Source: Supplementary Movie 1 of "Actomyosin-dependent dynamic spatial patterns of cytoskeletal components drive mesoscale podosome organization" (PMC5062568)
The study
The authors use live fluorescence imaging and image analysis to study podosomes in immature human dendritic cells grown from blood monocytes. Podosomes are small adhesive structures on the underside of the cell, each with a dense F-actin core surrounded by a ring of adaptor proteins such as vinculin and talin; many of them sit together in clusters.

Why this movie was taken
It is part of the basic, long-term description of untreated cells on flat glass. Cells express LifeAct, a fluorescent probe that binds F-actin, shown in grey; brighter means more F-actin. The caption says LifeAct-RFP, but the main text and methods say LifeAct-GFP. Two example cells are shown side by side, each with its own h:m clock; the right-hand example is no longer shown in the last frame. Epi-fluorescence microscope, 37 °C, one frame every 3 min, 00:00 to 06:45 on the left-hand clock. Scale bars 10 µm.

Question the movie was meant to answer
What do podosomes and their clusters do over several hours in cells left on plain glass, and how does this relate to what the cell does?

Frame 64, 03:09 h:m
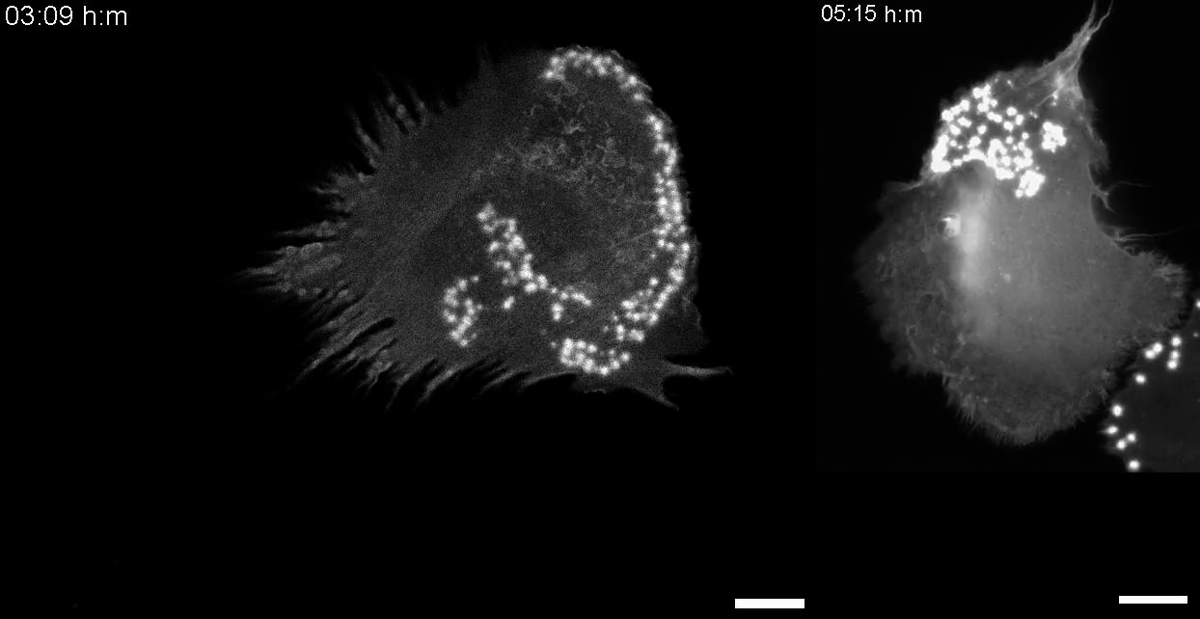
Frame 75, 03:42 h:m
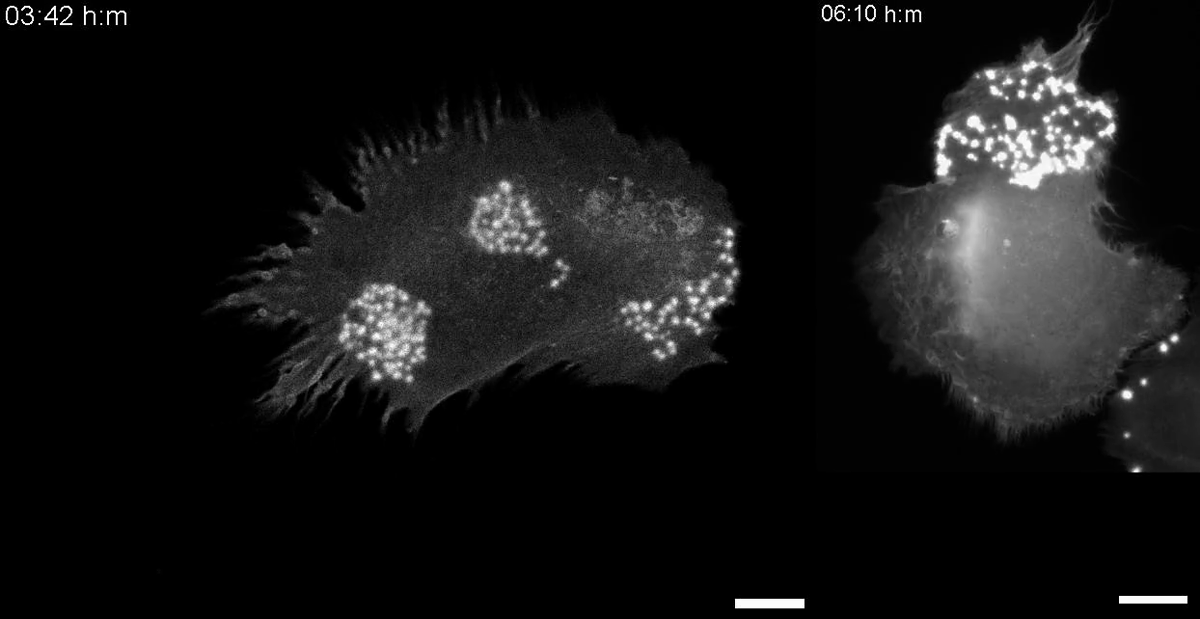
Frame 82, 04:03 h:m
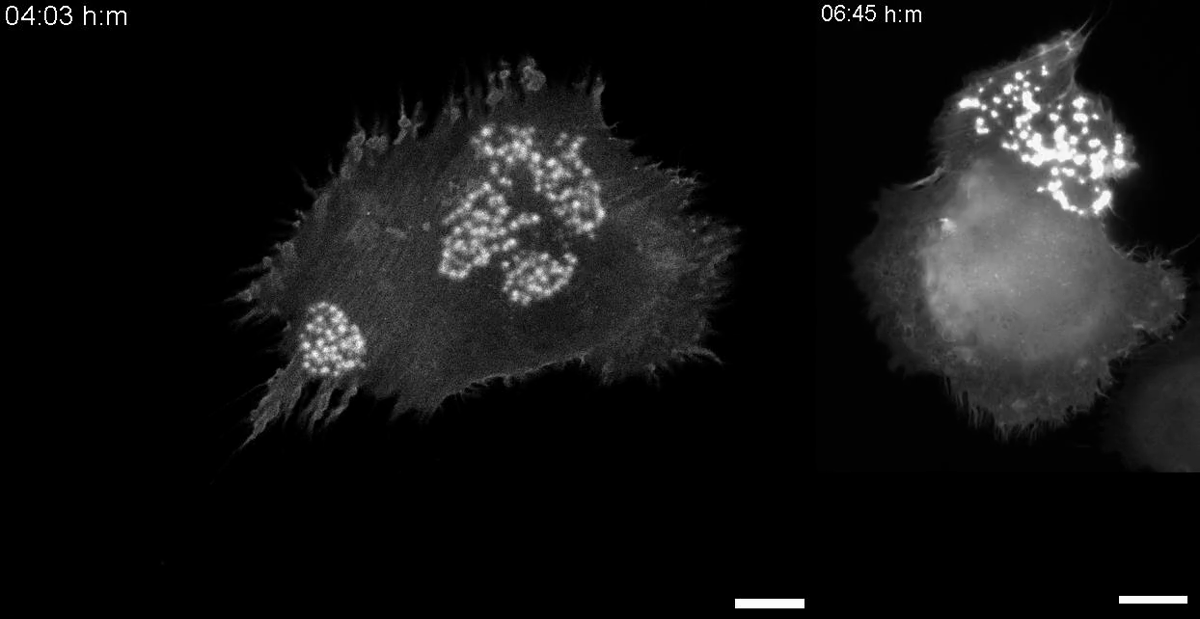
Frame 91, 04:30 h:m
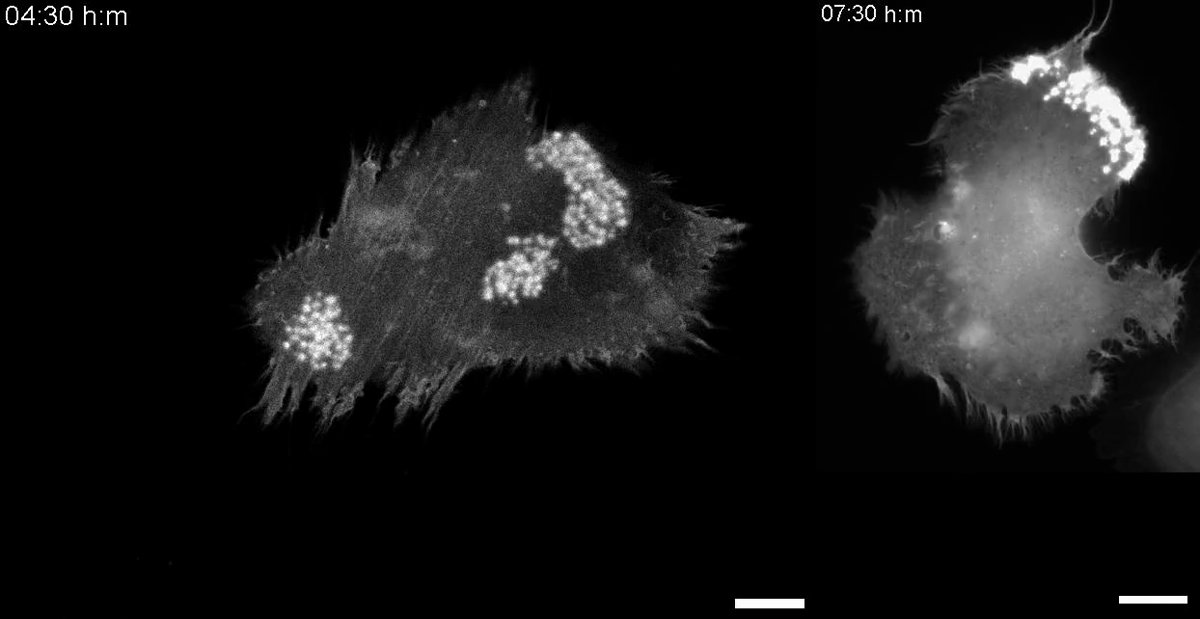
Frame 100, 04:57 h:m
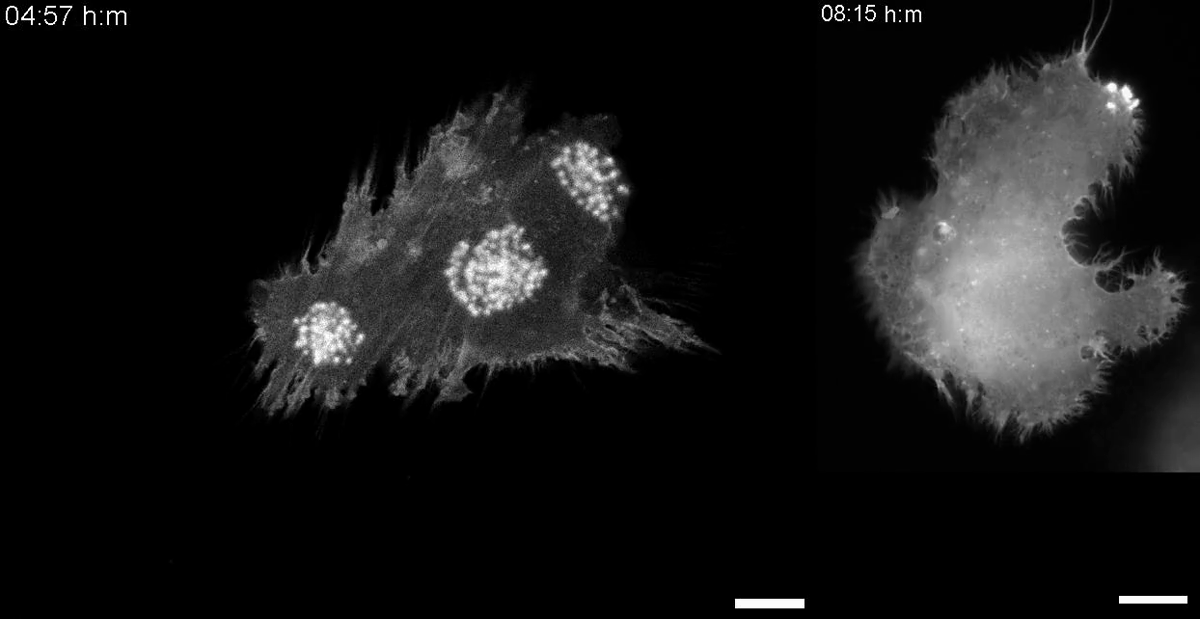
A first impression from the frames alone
The cell switches from marginal arcs with ruffle-like folds to compact interior rosettes with spiky edges and straight bundles. Frames: from about frame 24 to 74 many podosomes form thin bands behind smooth lobed margins, with short curved F-actin structures behind them. Between frames 75 and 78 the marginal group goes, a round body cluster enlarges and the lateral edge becomes spiky. By frames 82-89 oblique straight bundles cross the body around compact clusters, and long single-row arcs do not return in the displayed frames. Inference: this looks like a coordinated change of cytoskeletal regime, for example from Rac/Arp2/3-dominated protrusion to RhoA/myosin-dominated tension, not just relocation of one cluster. The earlier notes report the individual changes but not a joint switch.

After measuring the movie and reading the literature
Actin layout changes in overlapping steps, one cell
In one filmed dendritic cell, rows of adhesive actin dots along the edge regrouped into compact clusters and straight actin bundles followed about 15 minutes later, but some features changed much earlier and they later came apart, so a single cell-wide switch is not shown.

The cause proposed, a change from Rac-like to RhoA-like activity, cannot be tested here: there is no sensor, no myosin marker and no inhibitor in this movie. What follows is one event in one cell.

For nearly four hours this dendritic cell pushes out broad lobes edged with a thin band of podosomes and often filled with short curved actin structures. At frames 74-77 the last band, on the right, disappears while a round cluster grows in the body. Podosome groups become compact in a step at frame 75 (range 74-77). The remaining curved structures fade at 74 and are gone by about 78. The right margin becomes spiky at 78, parallel oblique bundles rise at about 80, above a shuffled-pixel control, and area falls from about 83-85. Podosome width shows no step at the change, so focus is not the cause.

Four steps within 18 minutes favour the first reader. Other measurements do not. The larger fall in curved structures is at frame 59, and they dip earlier while the arcs continue. Spikes rise on the left by 56 and at the top by about 70, and the right margin had been as spiky in frames 43-53. Aligned actin is present with the arcs in frames 43-50. Compact clusters without clear bundles open the film and return after frame 111, when the bundles fade. Distance of cores from the edge has no clear step. The features can therefore be combined in different ways, although this does not exclude a shared signal at 74-80.

The best reading is that the cell lost its last wide protrusion, took a new axis and shrank, with podosomes, edge and bundles following in overlapping steps. The order is measured; the cause is inferred.

The transition is in 1 of 2 cells of this movie and 0 of 7 cells in four others, which are short, drug-treated, labelled for vinculin or on scratched glass. The end state alone is in 2 of those 7.

The paper plots this cell only while the arcs form and otherwise speaks of rearrangements. Podosomes behind protruding edges are known, as is their loss through RhoA. What is left as new is the timed order in one untreated cell. Measuring cluster shape and bundle alignment in the authors' more than 10 cells would show whether it repeats.

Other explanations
1. One whole-cell change of regime (Rac-like to Rho-like), about 25%. For: steps at 74, 75, 78 and 80 and lasting shrinkage afterwards. Against: major curved-structure fall at 59, left spikes by 56, aligned actin with arcs at 43-50, compact clusters without bundles at 1-12 and after 111. These show that the parts can be separated; they do not exclude a signal at 74-80.

2. Local relocation of one cluster with unrelated changes elsewhere, about 10%. For: wide spread of the earlier times. Against: four changes within 18 min in the same cell.

3. Focus, brightness or light damage, about 5%. For: brightness rises and the cell shrinks late; the right cell also loses podosomes late. Against: no core-width step at the change, and brightness rises after it. There is no unexposed control, so light stress in the late shrinkage is not excluded.

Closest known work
Nearest: PMC5062568 (source, opened): same cell and movie; arc formation plotted, later regrouping and bundles not.

PMC3037472 (opened, by keyword): myeloid podosomes form behind the extending edge and disassemble at the back of the cluster. Same: marginal podosomes follow protrusion. Differs: no timed collapse into compact clusters with bundles.

PMC7907432 (opened, by keyword): PGE2 dissolves dendritic-cell podosomes by cAMP-PKA-RhoA, citing van Helden 2008 (not opened). Differs: drug-induced, and podosomes are lost.

PMC13297140 (opened, by keyword): podosome and focal adhesion/stress fibre balance in mouse dendritic cells by drug and time point; passages read show no spontaneous change followed in one cell.

PMC3609734 (opened, by keyword): podosome clusters at the leading edge of mouse dendritic cells; no such transition in the passages read.

PMC5765046 (rosette fission) and PMC3457939 (osteoclast belts): openings of abstracts only.

Left as new: the timed order in one untreated cell.

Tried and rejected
- My first reading, that curved structures had mostly ended by frame 59, was too strong: they are clear by eye in frames 62-72 and fall again at 74.
- My first date for shrinkage, frame 89, was a step-fit value; area already falls from about 83-85.
- Late rise in curved fraction comes from bright fibres in a dark hole of the body (frames 114-136) and was not read as ruffles returning.
- Pooled edge-spike index and solidity: spikes trade places between margins, and solidity jumps near frame 44 as the thin tail leaves the mask. Sectors used instead.
- Distance to edge as the marker: step too weak.
- Brightness or pixel noise as the source of alignment: not supported.
- A check gave no output and was rerun as a check.

